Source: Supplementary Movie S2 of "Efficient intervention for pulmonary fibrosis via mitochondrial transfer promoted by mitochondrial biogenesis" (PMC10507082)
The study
The authors treat human placenta-derived mesenchymal stem cells (hMSC) with the drug pioglitazone (10 µM, 5 days), iron oxide nanoparticles (30 µg/mL, 1 h, then 24 h in fresh medium), or both (Pg-Fe-hMSC), and study what happens to their mitochondria when they are placed with injured lung cells.

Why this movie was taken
It is the live view of Pg-Fe-hMSC co-cultured with TC-1 mouse alveolar epithelial cells injured beforehand with bleomycin; a companion movie shows untreated hMSC. Green: GFP in the TC-1 cells. Red: MitoTracker, loaded into the stem cells before co-culture to label their mitochondria (colours as in the paper's related figure). Single panel, confocal, one image every 5 min; the printed clock, counted from the start of co-culture, runs from 2 h 00 min to 3 h 35 min. Scale bar 50 µm. White arrows in the first frame were added by the authors; their meaning is not stated for this movie.

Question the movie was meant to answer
Where is the red mitochondrial label relative to the green cells, and does this change over the recording?

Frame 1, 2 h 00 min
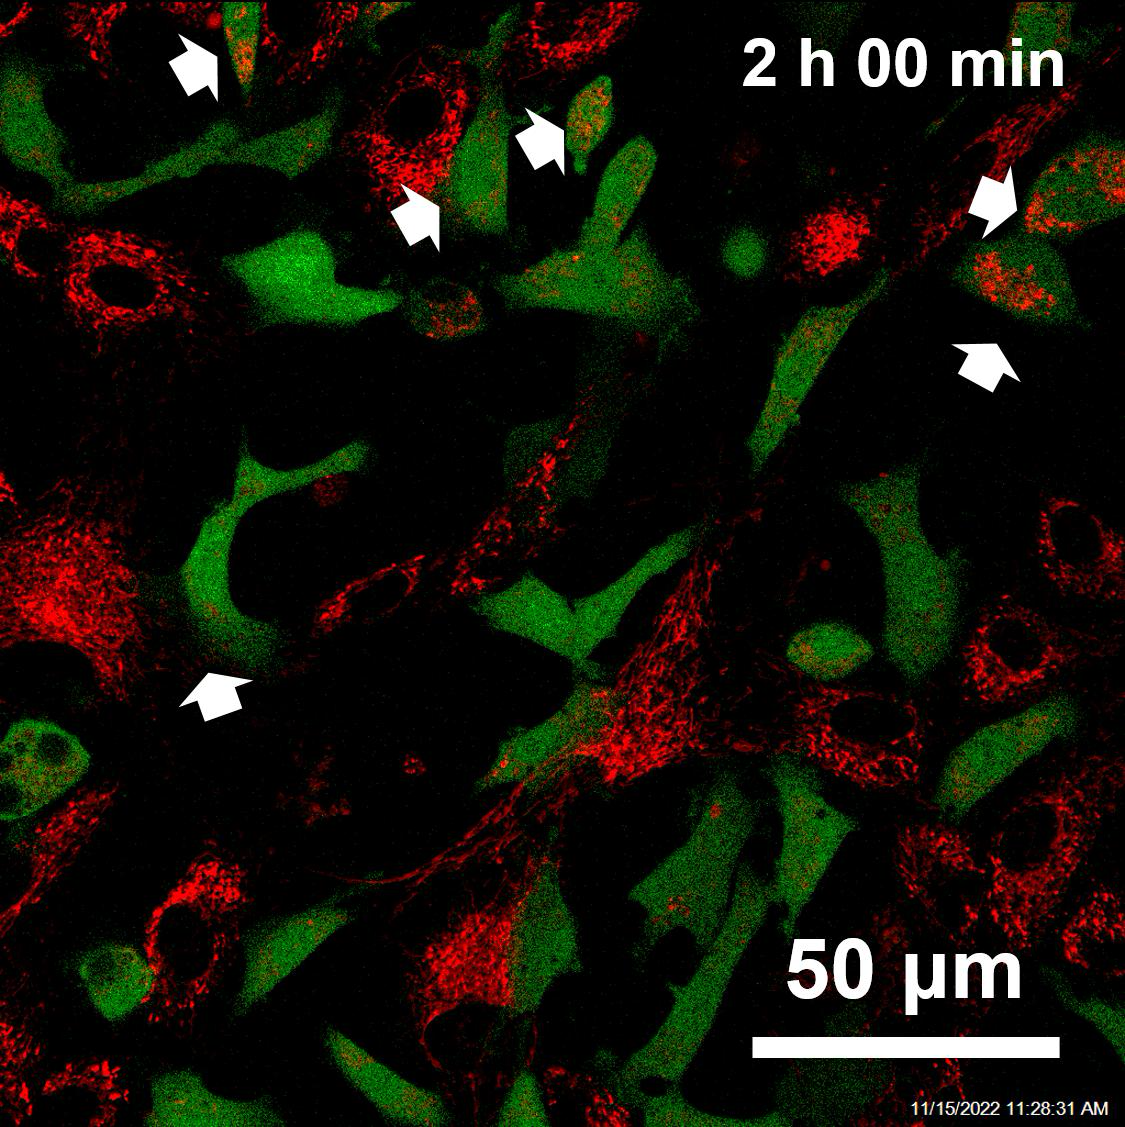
Two cell populations share this dish. The human stem cells carry MitoTracker in their mitochondria, which form dense networks around dark nuclei and run as filaments into long processes. The TC-1 epithelial cells fill with GFP, and bleomycin, which damages DNA and causes oxidative stress, has injured them beforehand. In other co-cultures with lung epithelium, MSC form nanotubes within 45 minutes and donate mitochondria, with nanotubes, gap junctions and vesicles tested as routes [PMC4942965]. Pioglitazone probably enlarges the donor's mitochondrial pool through PGC-1α, and iron oxide nanoparticles raise connexin 43 in other MSC [PMC8344020]. The movie asks whether donor label enters the injured cells.

Two hours in, stem cells lie directly against several TC-1 cells. Most label remains in the stem cells, but two neighbouring TC-1 cells hold dense clusters within their GFP outline, and two small oval or spindle-shaped TC-1 cells are also well labelled. Many others contain puncta or faint specks. In the upper dense cell, label flanks a GFP-filled centre, probably the nucleus, as cytoplasmic organelles would. This fits transfer before filming, but also dye passing into the TC-1 cells' own mitochondria, since MitoTracker can move between touching cells without mitochondria [PMC10917768]. Overlap also occurs: one stem cell's mitochondria run across a dim TC-1 cell and past its border. I see no clear nanotube.

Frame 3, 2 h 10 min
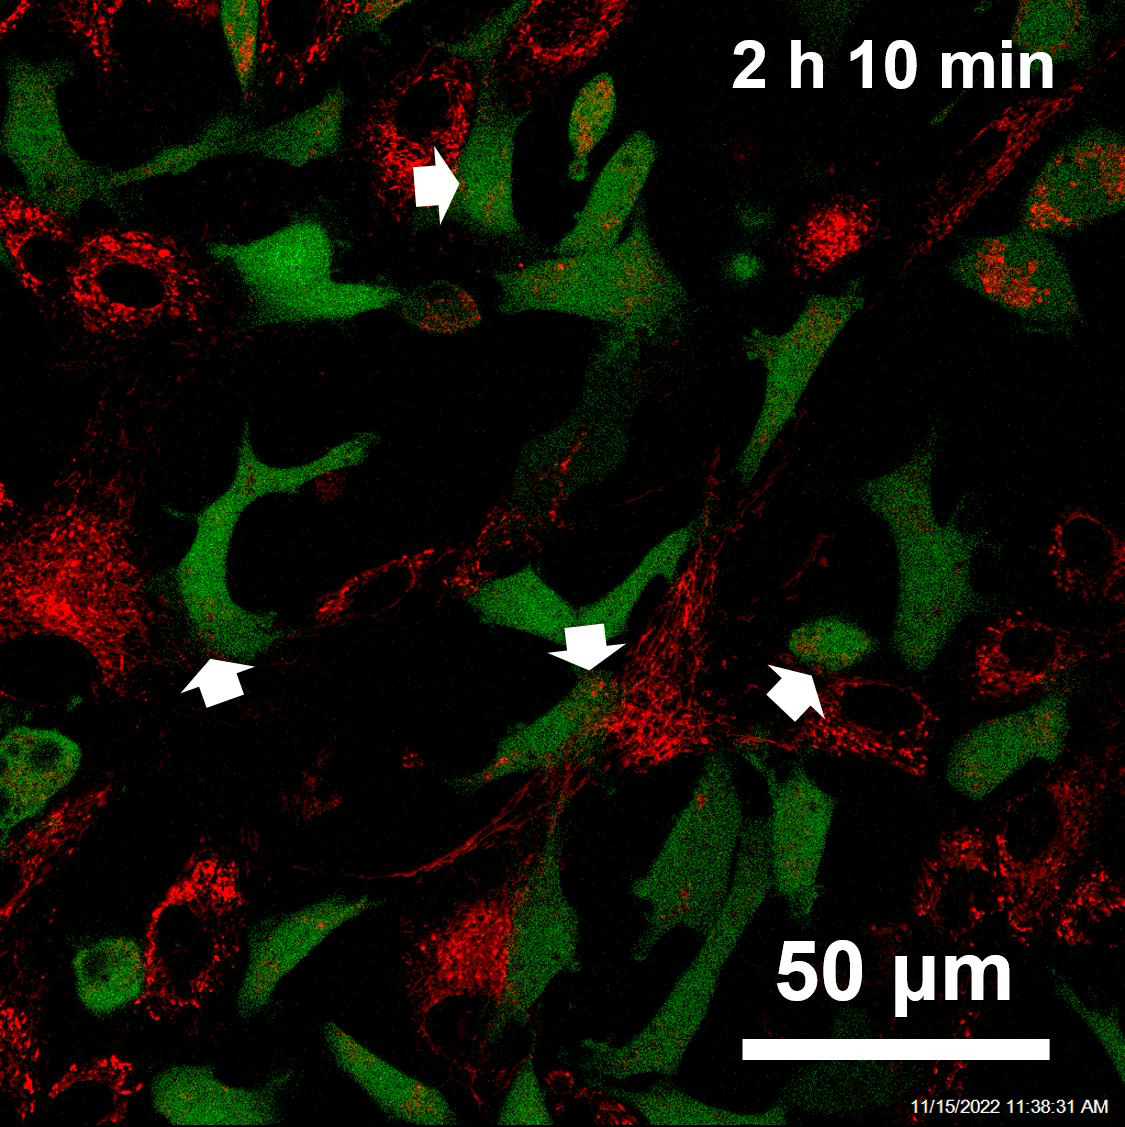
A TC-1 cell is probably finishing mitosis. One rounded GFP-bright body becomes two between 2 h 00 and 2 h 10 min, with centres about 9 µm apart at the end. Rounding followed by even separation fits anaphase and cytokinesis better than two loose cells drifting apart, though no DNA label confirms it. If so, bleomycin has not arrested every TC-1 cell.

The other injured TC-1 cells keep remodelling their edges against the stem cells, but no clear new transfer occurs. The two neighbouring TC-1 cells keep their dense MitoTracker clusters, and a spread cell below the large central stem cell keeps small ones at both ends. This persistence makes random noise unlikely, though a single plane cannot prove the label is inside.

Where the central stem cell abuts a TC-1 cell, a few puncta lie within the GFP border, but the two cells already overlapped there, so handover and shifting overlap look alike. The lens-shaped TC-1 cell, newly marked by an arrow, already had puncta at the start. Mitochondria form a finer strand between the central stem cell and its stem-cell neighbour, probably in a shared contact or process. No label is seen passing along the TC-1 protrusion that reaches toward it.

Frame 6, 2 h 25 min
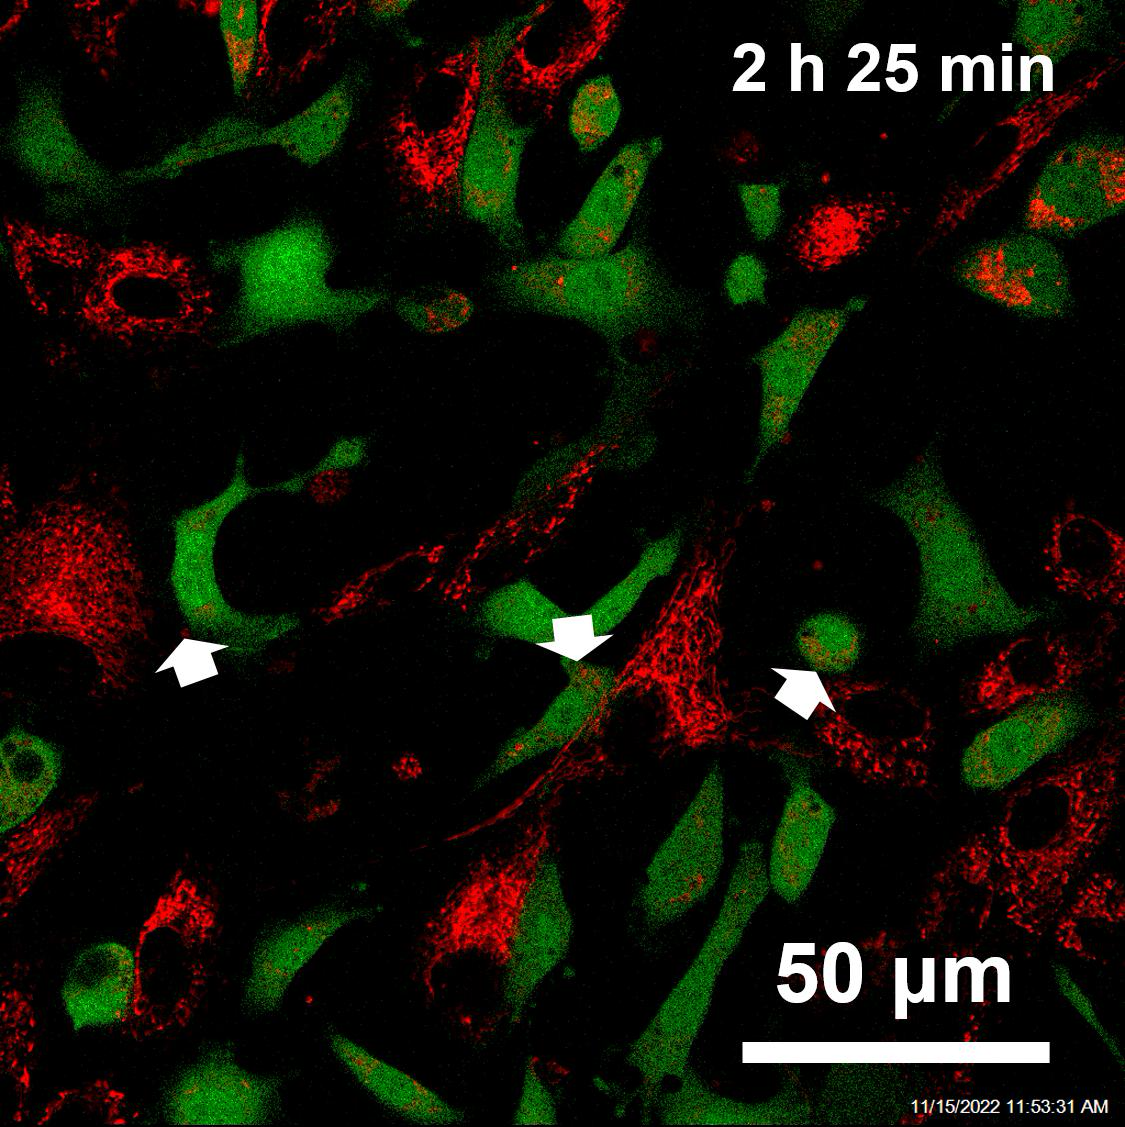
The central stem cell has begun to pull in the long process that runs past its TC-1 neighbour. The bright end of its mitochondrial line moves some 15 µm toward the cell body in fifteen minutes, while the rest of its network compacts. Thin cell margins and strands fade across the field as well, so a focus shift may exaggerate the change. Filaments still lie along the adjoining TC-1 cell, but I see no mitochondrion cross over. That TC-1 cell keeps small puncta at both ends, near the contact and at its far tip, so some probably belong to it rather than to overlap alone.

The two rounded TC-1 bodies move to roughly 12 µm apart by 2 h 20 min, then flatten and grow edges by 2 h 25 min, as sister cells do when they re-spread after division.

The lens-shaped TC-1 cell does the opposite: it rounds up while keeping its puncta, probably by loosening adhesion and contracting its cortex; rounding can also reflect stress.

The two TC-1 cells with dense clusters retain them. In the lower one, label now sits to one side of a round, GFP-filled area that is probably the nucleus. Such an arrangement modestly favours label inside the cytoplasm over a stem cell lying on top.

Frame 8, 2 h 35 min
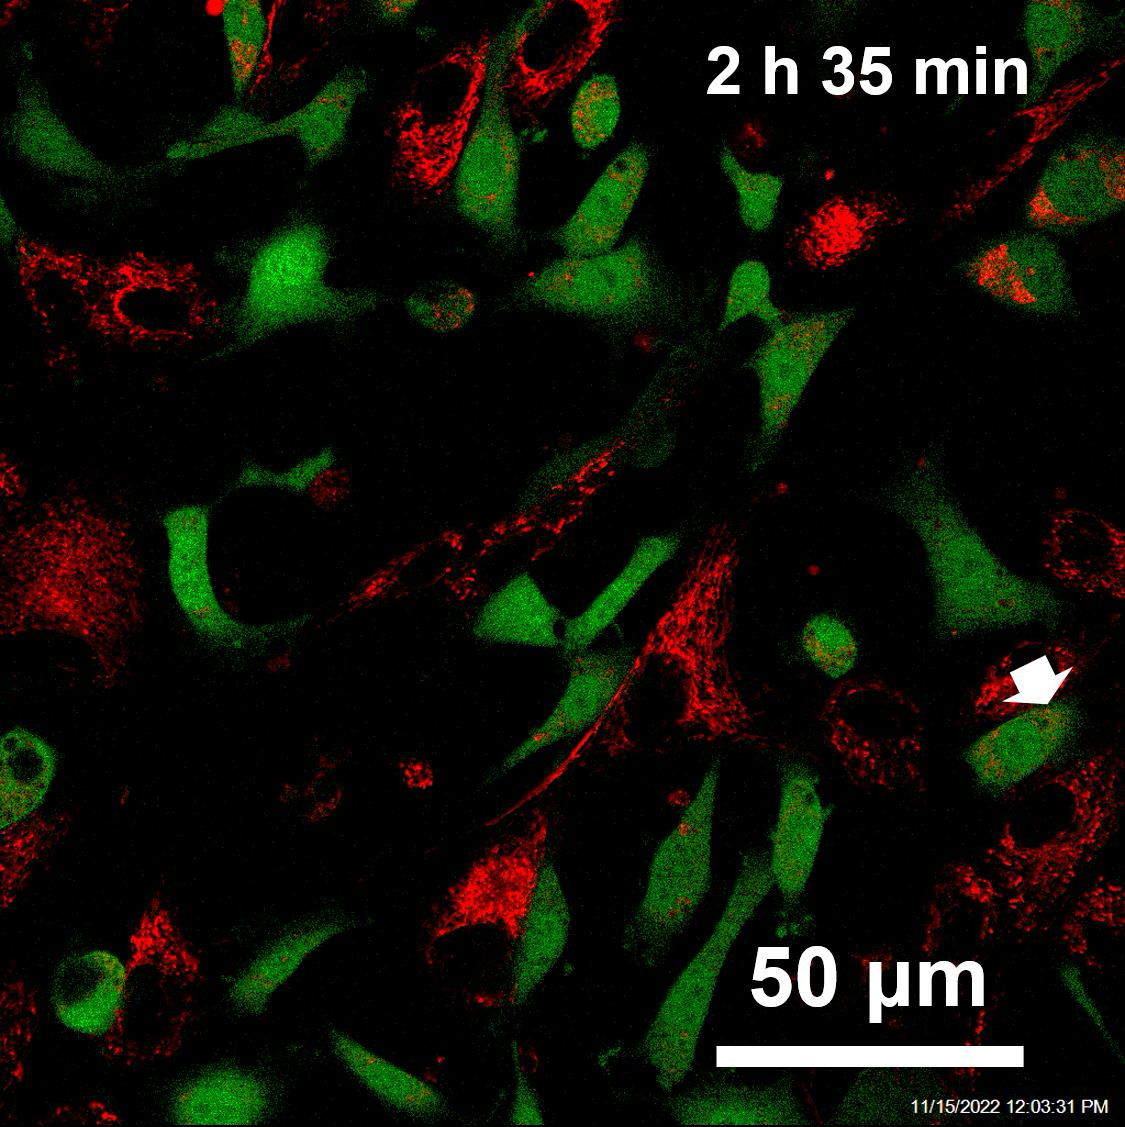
The two probable sister TC-1 cells are spreading out again. Each sends out edges away from the other, and the lower one reaches an older TC-1 neighbour by 2 h 35 min, so adhesion is being rebuilt.

The stem cells and TC-1 cells otherwise stay in contact without a traceable handover. The oval TC-1 cell now marked by an arrow lies between stem cells and has puncta at its edge facing one of them. It already carried puncta, so that edge could be a site of exchange or just overlap. Beside the central stem cell, mitochondria form a sharp, straight line along the TC-1 border without visibly entering. This line is missing at 2 h 30 min, when flat cell margins are in view, and returns at 2 h 35 min when they thin, so the process has probably lifted off the dish and is under tension.

The strand joining the central stem cell to its stem-cell neighbour shows the reverse pattern, which focus explains better than retraction. The two dense clusters persist despite these shifts.

Below the central stem cell, a TC-1 cell keeps its puncta at both ends. A separate labelled body comes into view just outside its edge, perhaps a vesicle or debris; uptake is not shown. Its neighbour leaves GFP-bearing beads behind one end, probably from tail retraction or injury-related blebbing.

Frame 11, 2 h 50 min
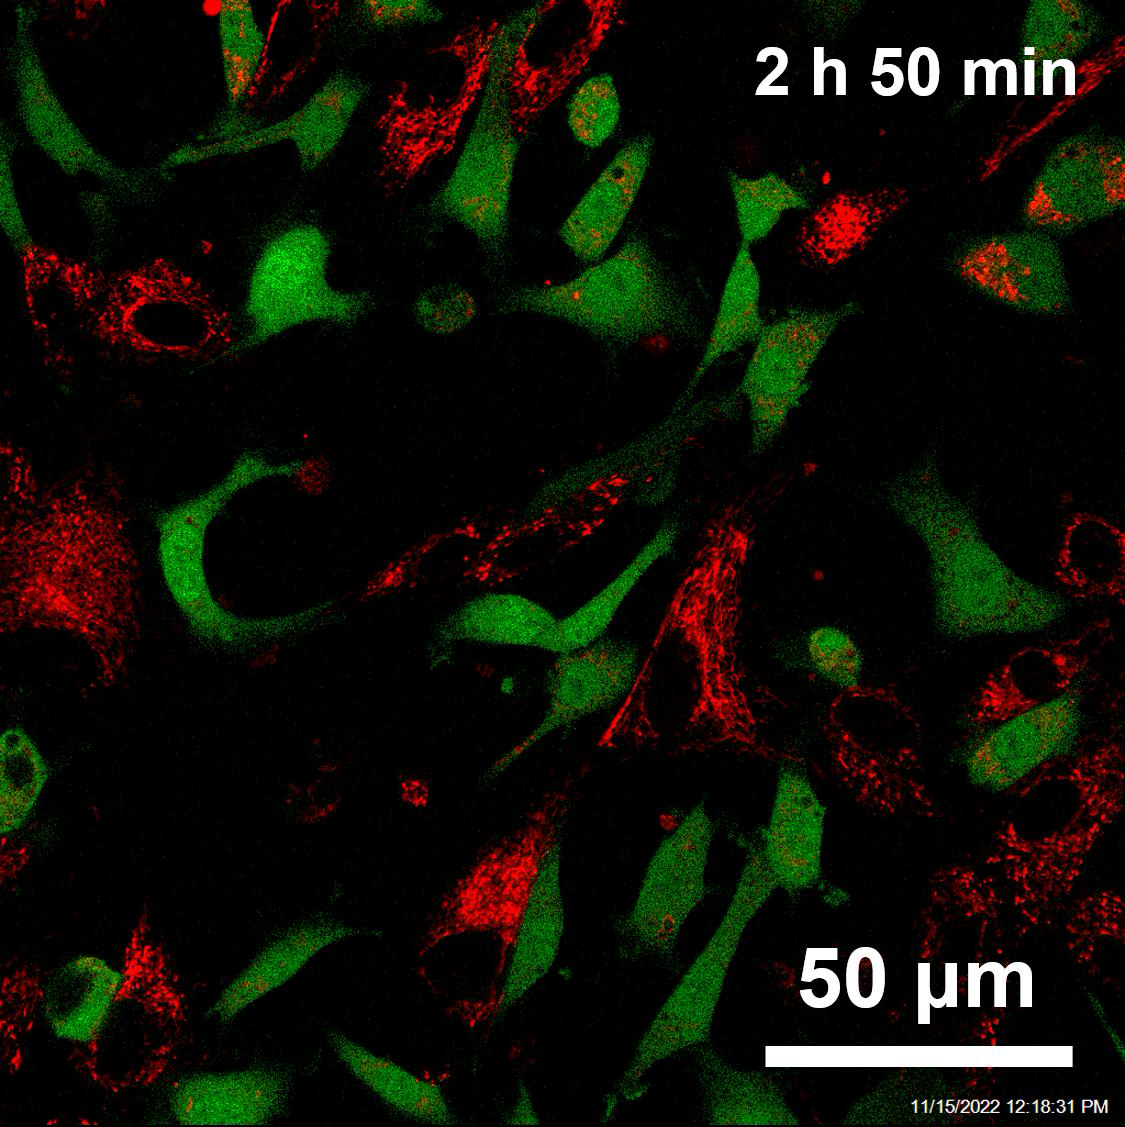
The central stem cell is completing the withdrawal of the long process that lay along its TC-1 neighbour. Its line of mitochondria shortens over the first ten minutes to a blunt, bright end, roughly 20 µm closer to the cell body, then stays nearly put. This steady, one-way shortening, continuing earlier retraction, fits release of adhesion and actomyosin contraction better than a focus shift. A faint labelled thread stays on the old track toward the stem cell below, probably a retraction fibre.

As the withdrawal opens a gap, the TC-1 cell keeps puncta in its body and along its thin tail. This strengthens the case that they belong to that cell, but does not show when or how they arrived.

The two spreading TC-1 sisters prove to be joined: a thin GFP-filled bridge appears between them from 2 h 40 min. Its position between partners that separated earlier fits an intercellular bridge left by cytokinesis rather than a new nanotube.

Below, the labelled body outside another TC-1 cell stays outside as that cell's tip pulls back, so uptake is not seen. A small ring-shaped label persists inside the cell's far end, perhaps a swollen mitochondrion or vesicle. The two dense clusters remain with their TC-1 hosts, and I still see no handover.

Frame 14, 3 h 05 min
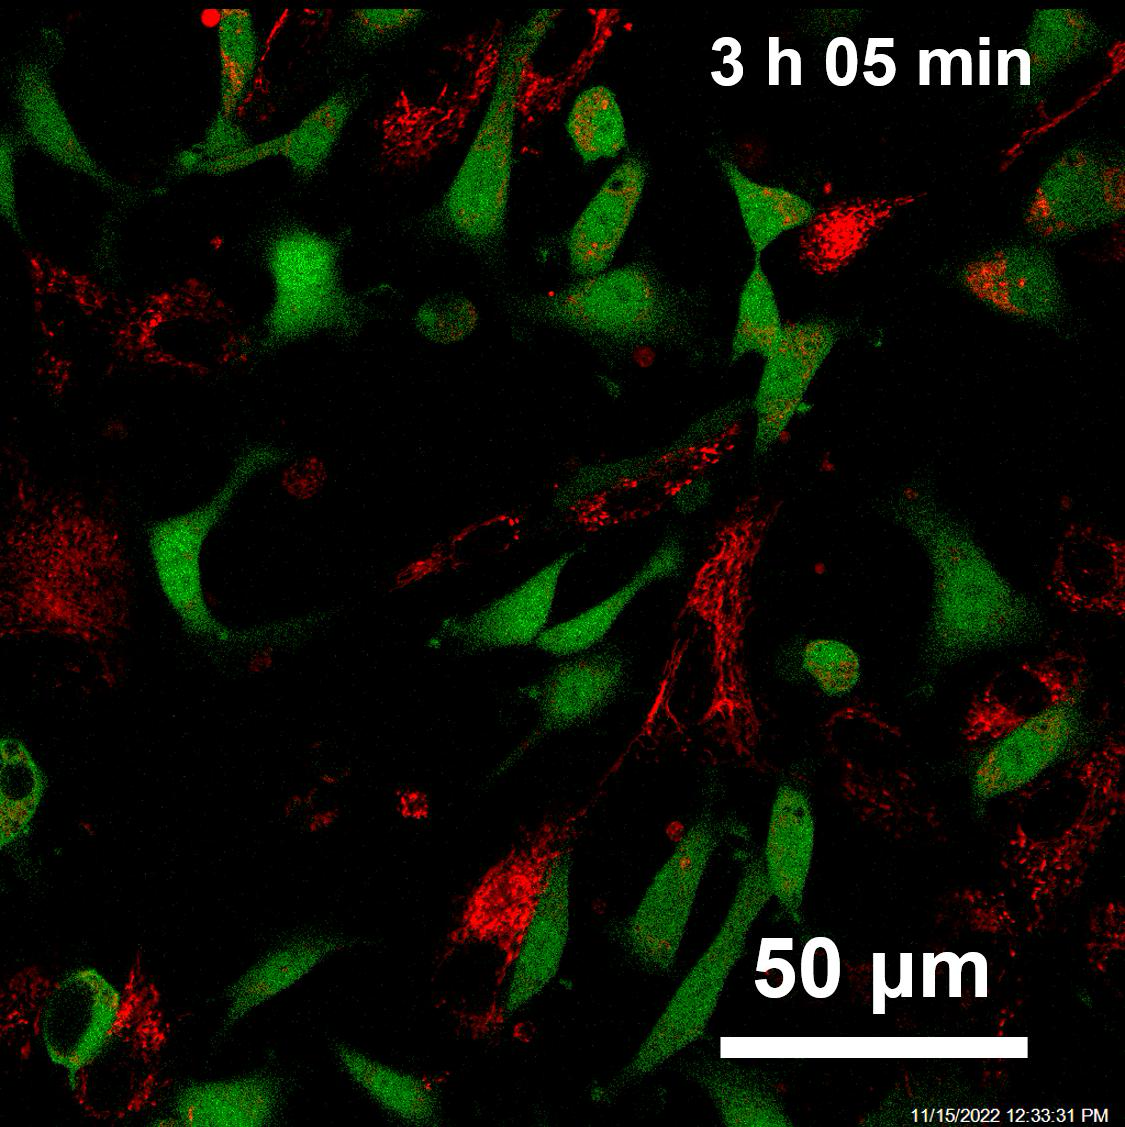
The central stem cell keeps contracting: its flank, still lined with mitochondrial filaments, draws inward and its base narrows from about 25 to 18 µm. The thread left on the track of the withdrawn process is now clearer and spans the gap to the stem cell below, probably as a retraction fibre or persistent stem-cell contact. It does not lead to a TC-1 cell.

A spindle-shaped stem cell, lying along a dim TC-1 cell, moves mitochondria toward the older TC-1 cell beside the lower sister. Their leading end closes from about 10 to 3 µm between 2 h 55 and 3 h 05 min, by organelle transport or advance of the whole cell.

The two TC-1 sisters remain bridged. Both carry faint, clustered label, mostly on the side away from the bridge. They could have shared it out at division, or each could have received label or dye separately. The upper sister extends an edge against a compact stem cell, without visible transfer.

In the TC-1 cell below the central stem cell, the compact spot near the upper tip persists inside the GFP outline, where it has been since filming began. The labelled body outside that tip stays outside, so it is not the spot's source. The dense clusters persist, though dimmer. Puncta in the TC-1 tail beside the central stem cell fade as the tail dims, so I hold their internal position less firmly.

